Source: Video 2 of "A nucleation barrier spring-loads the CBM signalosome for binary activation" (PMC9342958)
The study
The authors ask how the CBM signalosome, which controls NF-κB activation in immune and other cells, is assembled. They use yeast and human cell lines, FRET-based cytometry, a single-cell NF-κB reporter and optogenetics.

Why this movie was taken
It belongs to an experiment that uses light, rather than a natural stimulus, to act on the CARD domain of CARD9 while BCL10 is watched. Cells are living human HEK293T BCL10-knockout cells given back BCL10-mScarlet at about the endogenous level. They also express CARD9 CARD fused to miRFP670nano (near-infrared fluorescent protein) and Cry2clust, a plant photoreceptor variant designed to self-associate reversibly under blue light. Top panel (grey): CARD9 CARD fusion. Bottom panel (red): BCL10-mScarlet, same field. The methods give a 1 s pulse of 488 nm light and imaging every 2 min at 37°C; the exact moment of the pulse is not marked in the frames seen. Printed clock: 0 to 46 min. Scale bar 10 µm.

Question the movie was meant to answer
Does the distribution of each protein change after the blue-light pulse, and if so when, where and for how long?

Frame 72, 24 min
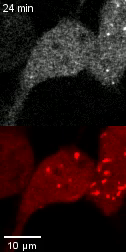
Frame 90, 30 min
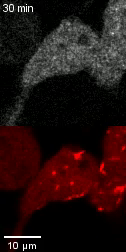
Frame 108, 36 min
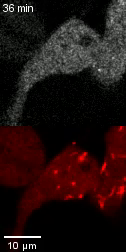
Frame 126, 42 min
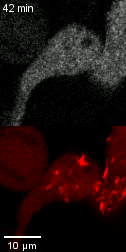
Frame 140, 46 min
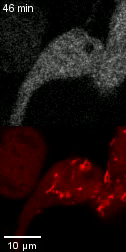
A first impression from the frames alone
BCL10 polymers repeatedly form hollow rings or loops with dim centres. Frames: at about 32 min the neighbour holds a large BCL10 body with a dim hole and a separate round, dim-centred body at its lower tip. At 44-46 min the central cell's compact star becomes a ring, and at 46 min the border filament carries a small loop. Four sites in two cells make a single chance rotation less likely. Known from other work: activated BCL10 assemblies can be cleared by p62-linked selective autophagy, and filaments can bundle or wrap organelles. Inference: the rings may be bent filaments closing on themselves, BCL10 coating a vesicle, or early engulfment. The ring form would change how much polymer surface is open to MALT1. Rotation or defocus could still produce some of them.

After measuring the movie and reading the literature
BCL10 rings: mostly crowding, occasional real loops
Of four hollow BCL10 rings proposed in this movie only one is firm and such gaps are no commoner than crowded rods give by chance, yet a sharper companion movie does show one BCL10 filament loop filled with ordinary cytoplasm.

First, what could not be tested: no volume, membrane marker or autophagy marker exists for this experiment. The test that could be run, chance crowding, came out against a special ring-forming process.

After blue light, BCL10 leaves the diffuse pool and builds rods that grow into branched clusters. The first reader saw four of these turn hollow. There are 24 independent images and red is stored in 2x2 blocks, about 0.54 µm, so each proposed hole is about one real pixel wide.

One of four is firm. The star beside the dark round area of the central cell has an enclosed dim centre at 44 and 46 min, depth 38 with noise about 5. It is a bright lobe with a faint arc, not an even ring. The neighbour's large body has a weak hole in one image. The tip body is filled. The border loop is not securely enclosed and looks like two close strands.

Is a special cause needed? I scattered the movie's own early rods at the same polymer area. Chance gave 0.7-1.8 holes per image, or 0.6-2.5 when local crowding was kept; the movie has 0-2. The detector finds 90% of injected rings. Persistence of the star's gap over two images was not modelled.

Two results speak against crowding as the whole story. In Video 1, after PMA, 2 of 306 object counts have holes, both at one edge of the field; viewed closely, the 90 min image is a clear filament loop about 1 µm across inside. And Figure 4 supplement 2A shows transfected wild-type and R36E BCL10 as bundles with oval gaps, and R58G as curved bundles, without comment. Real loops can therefore happen, though rarely in the movie where I could count well.

What fills the centre? In the star's gap the diffuse CARD fusion is at the local level (73 and 68, average about 70), while the dark area falls to 12-25. In the Video 1 loop EYFP-p65 is not reduced. This argues against a large vesicle; one below half a micrometre could hide. Polymer area keeps rising, so nothing suggests clearance.

The nearest paper opened, PMC8184007, treats Bcl10 filaments as stiff and puts apparent joins down to resolution. The source text returned no ring, and Figure 5B stops at 40 min with the star solid.

Conclusion: the four sites are mostly unresolved crowded rods (about 70%); a true loop at the star is possible (about 20%). Seen: one firm gap here, one clear loop in Video 1. Untested: bending, wrapping, engulfment and any effect on MALT1.

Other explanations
A. A filament or bundle curves and closes at the star (about 20%). For: 2 of 2 last images; a clear loop in 1 cell of Video 1; R58G bundles curve and R36E and wild-type bundles look hollow in Figure 4 supplement 2A. Against: at most 1-2 of 4 sites; chance rate not exceeded; PMC8184007 treats filaments as stiff.
B. BCL10 coats a vesicle or organelle (about 5%). Against: CARD fusion is not lowered in the star gap (73, 68 against a mean of about 70), while the dark area is 12-25; in Video 1 the EYFP-p65 signal in the loop (28) is not below a sampled nearby cell area (20). A vesicle under about 0.5 µm would escape this test.
C. Early autophagic engulfment (about 2%). Published for T-cell Bcl10 filaments, but no marker here, and polymer area keeps rising to 46 min.
D. Compression, clipping or focus (about 3% for the star). Likely contributes to the tip and border sites.

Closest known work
Nearest: PMC8184007 (opened in part): super-resolution Bcl10-GFP filaments in T cells; apparent joins attributed to limited resolution, filaments taken as stiff, autophagosomes prefer ends. Same: crowded filaments that look joined. Differs: T cells, fixed, no ring in the passages read.
PMC9342958 itself (opened, figures viewed): hollow or curved bundles visible after transfection, not discussed.
PMC4388727 (opened in part): human and zebrafish BCL10 filaments in HEK293 cells; no ring in the passages read.
PMC6255920 (opened in part): BCL10 clusters; says high-resolution imaging is needed for their architecture.
PMC6168461 (abstract only): helical BCL10-MALT1 structure. PMC2174297 (BCL10 filaments, 2000): not available.
Left as new: one resolved loop at about endogenous level in Video 1, and one possible loop here; neither shows a mechanism.

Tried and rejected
First hole-filling call failed on a software argument, repeated in a check. The native grid was dropped for counting because red is stored in 2x2 blocks. In a check the depth minima for tip and border lay outside the named bodies, and the dark-area control at 44-46 min lay outside the cell; both redone in a check. The hard-cut null overstated deep holes, so a softer, density-preserving one was run. A first Video 1 test was too strict and found none; a loose one was contaminated by a nucleolus; a check replaced both. My first draft dismissed the two Video 1 candidates unseen; viewing them showed a real loop, which lowered my confidence in crowding alone. Searches found no BCL10 ring paper.

